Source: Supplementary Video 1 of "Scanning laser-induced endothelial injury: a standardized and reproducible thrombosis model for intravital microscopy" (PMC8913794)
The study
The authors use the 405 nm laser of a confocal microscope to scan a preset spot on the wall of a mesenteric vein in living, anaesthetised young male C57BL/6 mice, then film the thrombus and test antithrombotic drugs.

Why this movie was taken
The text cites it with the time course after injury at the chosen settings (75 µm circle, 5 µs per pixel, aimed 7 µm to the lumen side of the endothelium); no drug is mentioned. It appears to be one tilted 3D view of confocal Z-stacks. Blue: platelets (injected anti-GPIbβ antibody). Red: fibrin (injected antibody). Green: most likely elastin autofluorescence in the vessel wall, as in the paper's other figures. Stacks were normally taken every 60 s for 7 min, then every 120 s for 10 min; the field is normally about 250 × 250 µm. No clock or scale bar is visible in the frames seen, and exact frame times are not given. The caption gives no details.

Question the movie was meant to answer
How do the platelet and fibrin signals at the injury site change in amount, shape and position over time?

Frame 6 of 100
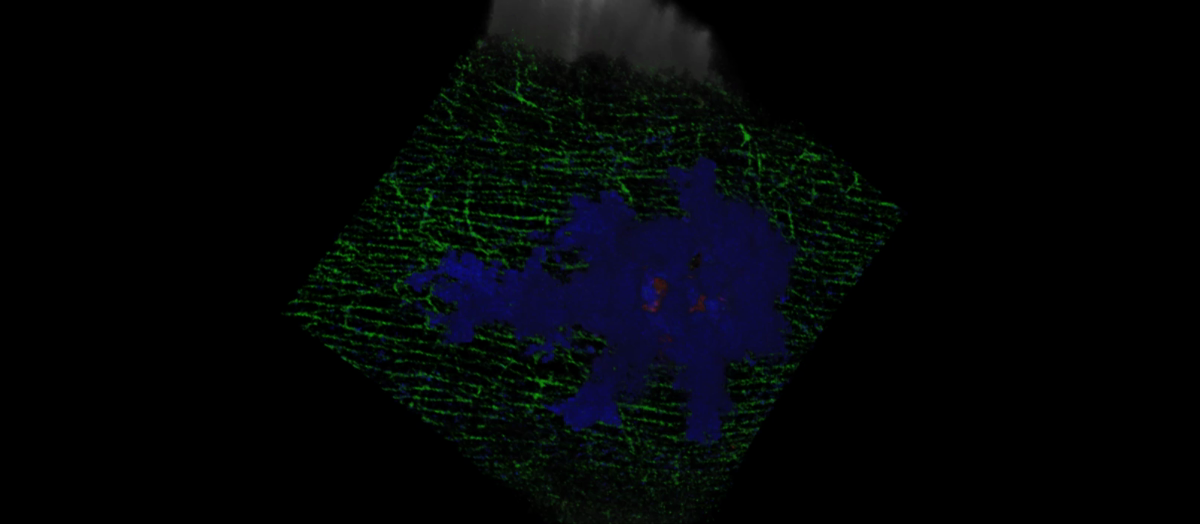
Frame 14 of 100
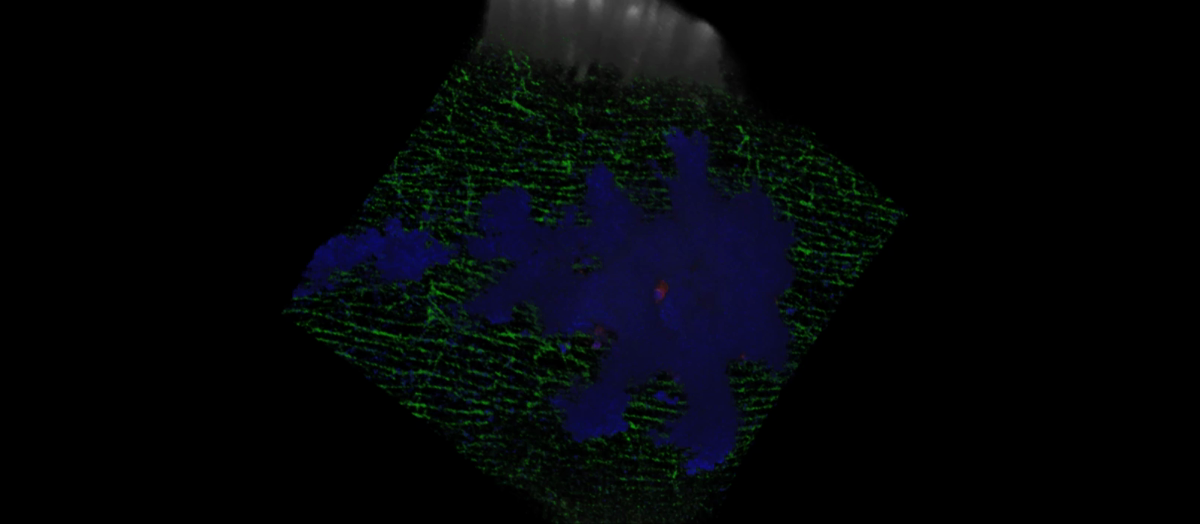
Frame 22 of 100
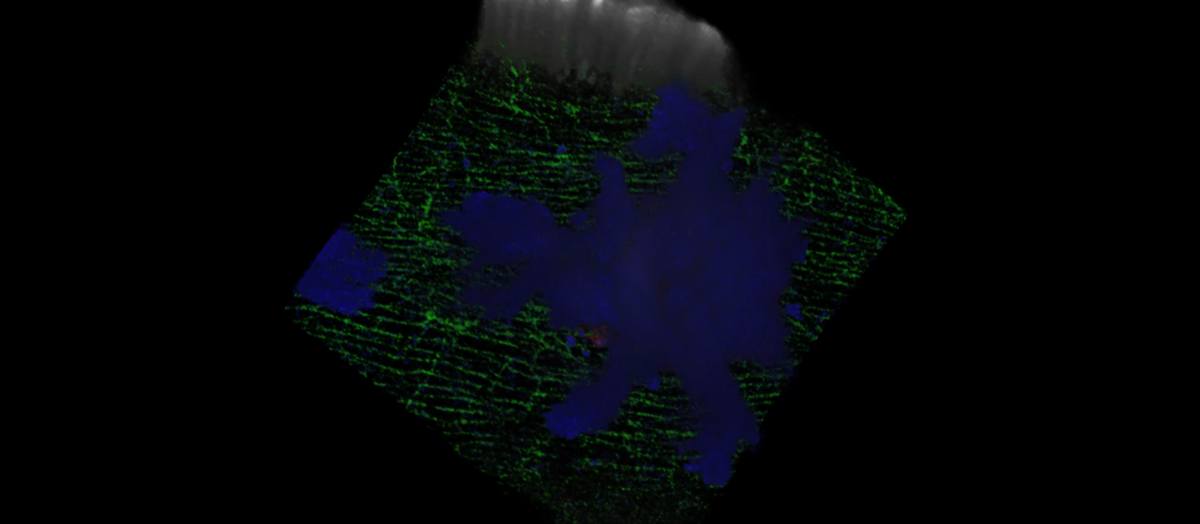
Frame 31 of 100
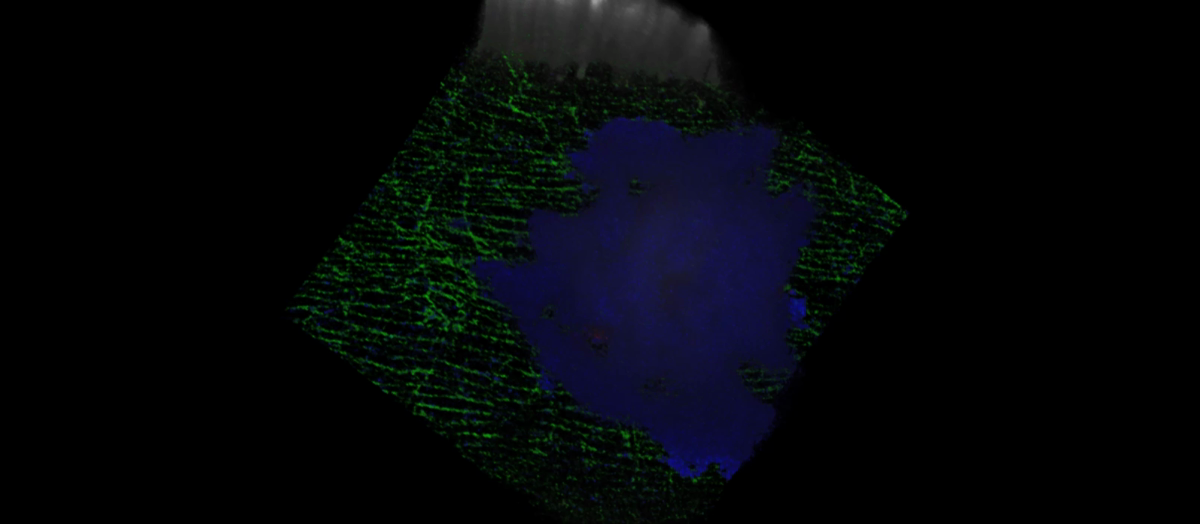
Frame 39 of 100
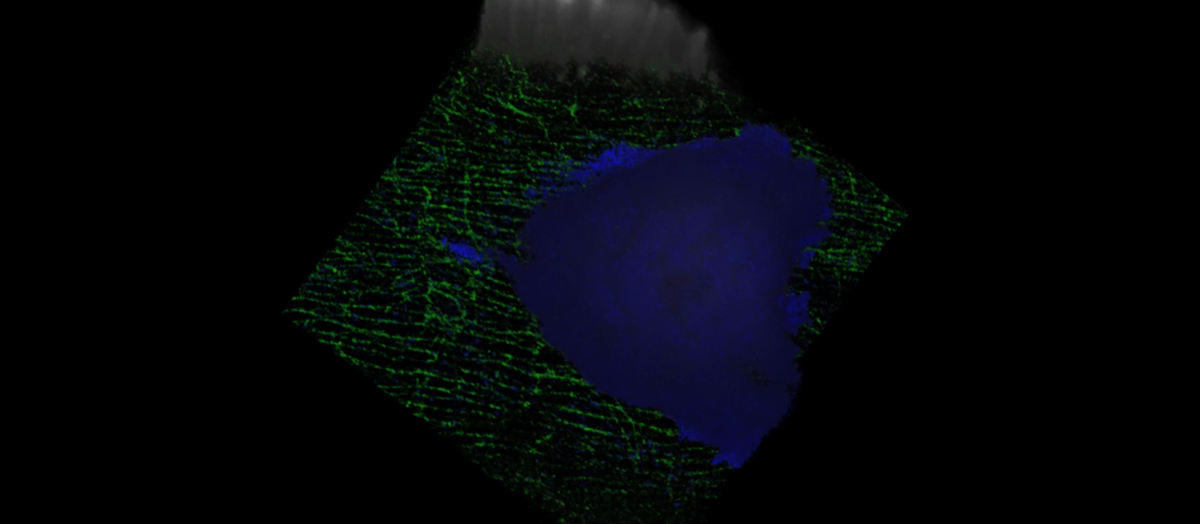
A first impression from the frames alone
Platelet regions with brighter GPIbβ signal are often those lost or trimmed one view later. Seen: the outlying platelets are repeatedly brighter than the main mass, and many are gone or cut back by the next views. Examples are the outer tongue at frame 6, the detached aggregate at frames 14–28, some lobe tips at frame 22, the fringe and small aggregate at frames 39–42, and the textured rim of the downstream bulge at frames 47–53. The earlier notes treated brightness only as an unreliable count. Inference: brightness may mark a thin, recently arrived or weakly activated layer with full surface GPIb and good antibody access, so it could predict embolisation. Exceptions: a bright upstream cluster lasts several views and a bright flank rim lasts late in the movie. A thin layer may simply render brighter and also be easier to shear off, so this may be a thickness effect and not a receptor effect.

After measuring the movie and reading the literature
Bright clot edges are lost more often
In one filmed mouse clot, half of the bright edge patches (18 of 36) were gone by the next view, against about one in seven dimmer edge blocks (42 of 303), possibly because low, fresh edges both look brighter in this 3D view and are less settled.

What cannot be tested comes first. This is a rendered view of one thrombus. Raw per-voxel GPIbβ, true height and any activation marker are missing, and no other movie shows platelets building a thrombus. The cause of the pattern, and whether lost platelets embolised, retracted or moved out of the field, are therefore open.

What is seen: the movie has 13 views. Choosing bright margin patches by rule, 18 of 36 were lost by the next view between 1 and 6 min, against 42 of 303 dim margin blocks. Each of the six views points the same way, as does pixel brightness at matched distance from the edge (AUC 0.67-0.82). So the reader's 'often' is right, but half of the bright patches stayed, including the upstream cluster and a lower lobe tip. Without matching for edge distance the effect vanishes at 4 and 6 min; a sector test finds it at four of six steps. At 0.3 min none of 4 bright patches was lost.

Why might bright margins be lost? My preferred reading is that low, thin, newly gained margins both render brighter and turn over. The same covered area dimmed from 80.8 to 55.2 within a minute as the mass grew, with elastin outside unchanged, then slowly brightened. In the paper's means over 51 thrombi, total fluorescence divided by volume, read by eye, shows no such early drop, which argues against general receptor loss as the cause of the dimming. Elastin showing through predicts loss about as well as brightness (0.73 vs 0.74), and brightness adds little to position, newness, see-through and texture (0.821 to 0.842). Newly gained area is lost far more than old area (0.33 vs 0.05 at 2 min).

Several measurements go against this reading. Brightness still predicts loss within see-through classes, brightness and see-through are barely correlated, the centre of the mass is bright too, and newly gained pixels are often dim. A receptor effect is thus not excluded; activated platelets do lose GPIb in vitro (PMC7040538). But new patches that stayed were hardly brighter than old ones at 1, 3 and 4 min.

The nearest paper opened is the source itself, which describes a highly dynamic platelet periphery and a less activated shell. What is left as new is a count in one thrombus. It is modest, and mainly a caution: rendered brightness should not be read as receptor level until the raw stacks are measured.

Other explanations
1. Receptor effect (more GPIb on weakly activated recent platelets, or better antibody access), about 15%. For: activated platelets lose surface GPIb in vitro (PMC7040538); shell is P-selectin negative (Fig 5f); the residual prediction in a check. Against: new-and-kept vs old-and-kept blocks are nearly equal at 1, 3, 4 min (45.9 vs 43.6, 37.3 vs 36.2, 34.1 vs 35.0), though 44.3 vs 38.8 at 2 min; gained pixels at 4, 5, 7, 9, 11, 13 and 15 min average dimmer than kept ones; at 0.3 min the youngest bright patches were all kept, 0 of 4 lost; antibody circulated before injury. Untested: no activation marker in this movie.
2. Loose packing or lumpy texture, about 15%. For: local texture predicts loss (AUC 0.76). Against: texture scales with brightness. Untested separately.
3. Chance, threshold or residual drift, about 10%: one thrombus, non-independent patches. Against: all six views at matched edge distance and all six in the patch count point the same way.
Separately, the kind of loss is untested: embolisation, retraction and movement out of the field all count as lost. The 3-4 min step loses 23% of the area while lobes become a rounded mass, and the detached aggregate touches the field edge.

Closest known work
PMC8913794 (source, opened; nearest): same thrombus model and movie, dynamic platelet periphery and less activated shell. What is left: the patch-by-patch count linking rendered brightness to loss in one thrombus.
PMC7040538 (opened in passages): surface GPIb falls on activated platelets by shedding and internalisation; in vitro, no thrombus fate.
PMC11456528 (opened in passages): confocal signal falls with depth in cell clusters, up to about 70%; same optical issue, other tissue.
PMC8745592 and PMC6899896 (search openings only): stability of shell-like aggregates in vitro, and increased embolisation in a mutant; no brightness predictor in the openings.
Eight searches returned no title or opening saying that GPIb brightness predicts loss; this is a limited search.

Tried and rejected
Repeated frames: 13 views, one frame each used. Saturation: none. Global display change: elastin and background blue outside are steady. Drift: corrected; checks are uncorrected (up to about 4 px at 0.3 and 6 min). Grey veil: subtracted in checks. Hand-picked patches: replaced by a rule-based count. Brightness as simple newness: rejected, gain AUC ranges from 0.78 (5-6 min) to 0.04 (13-15 min). Calling the whole finding an artefact: withdrawn after the count, because the association stands and the optical cause is not proven. A check failed (missing module).

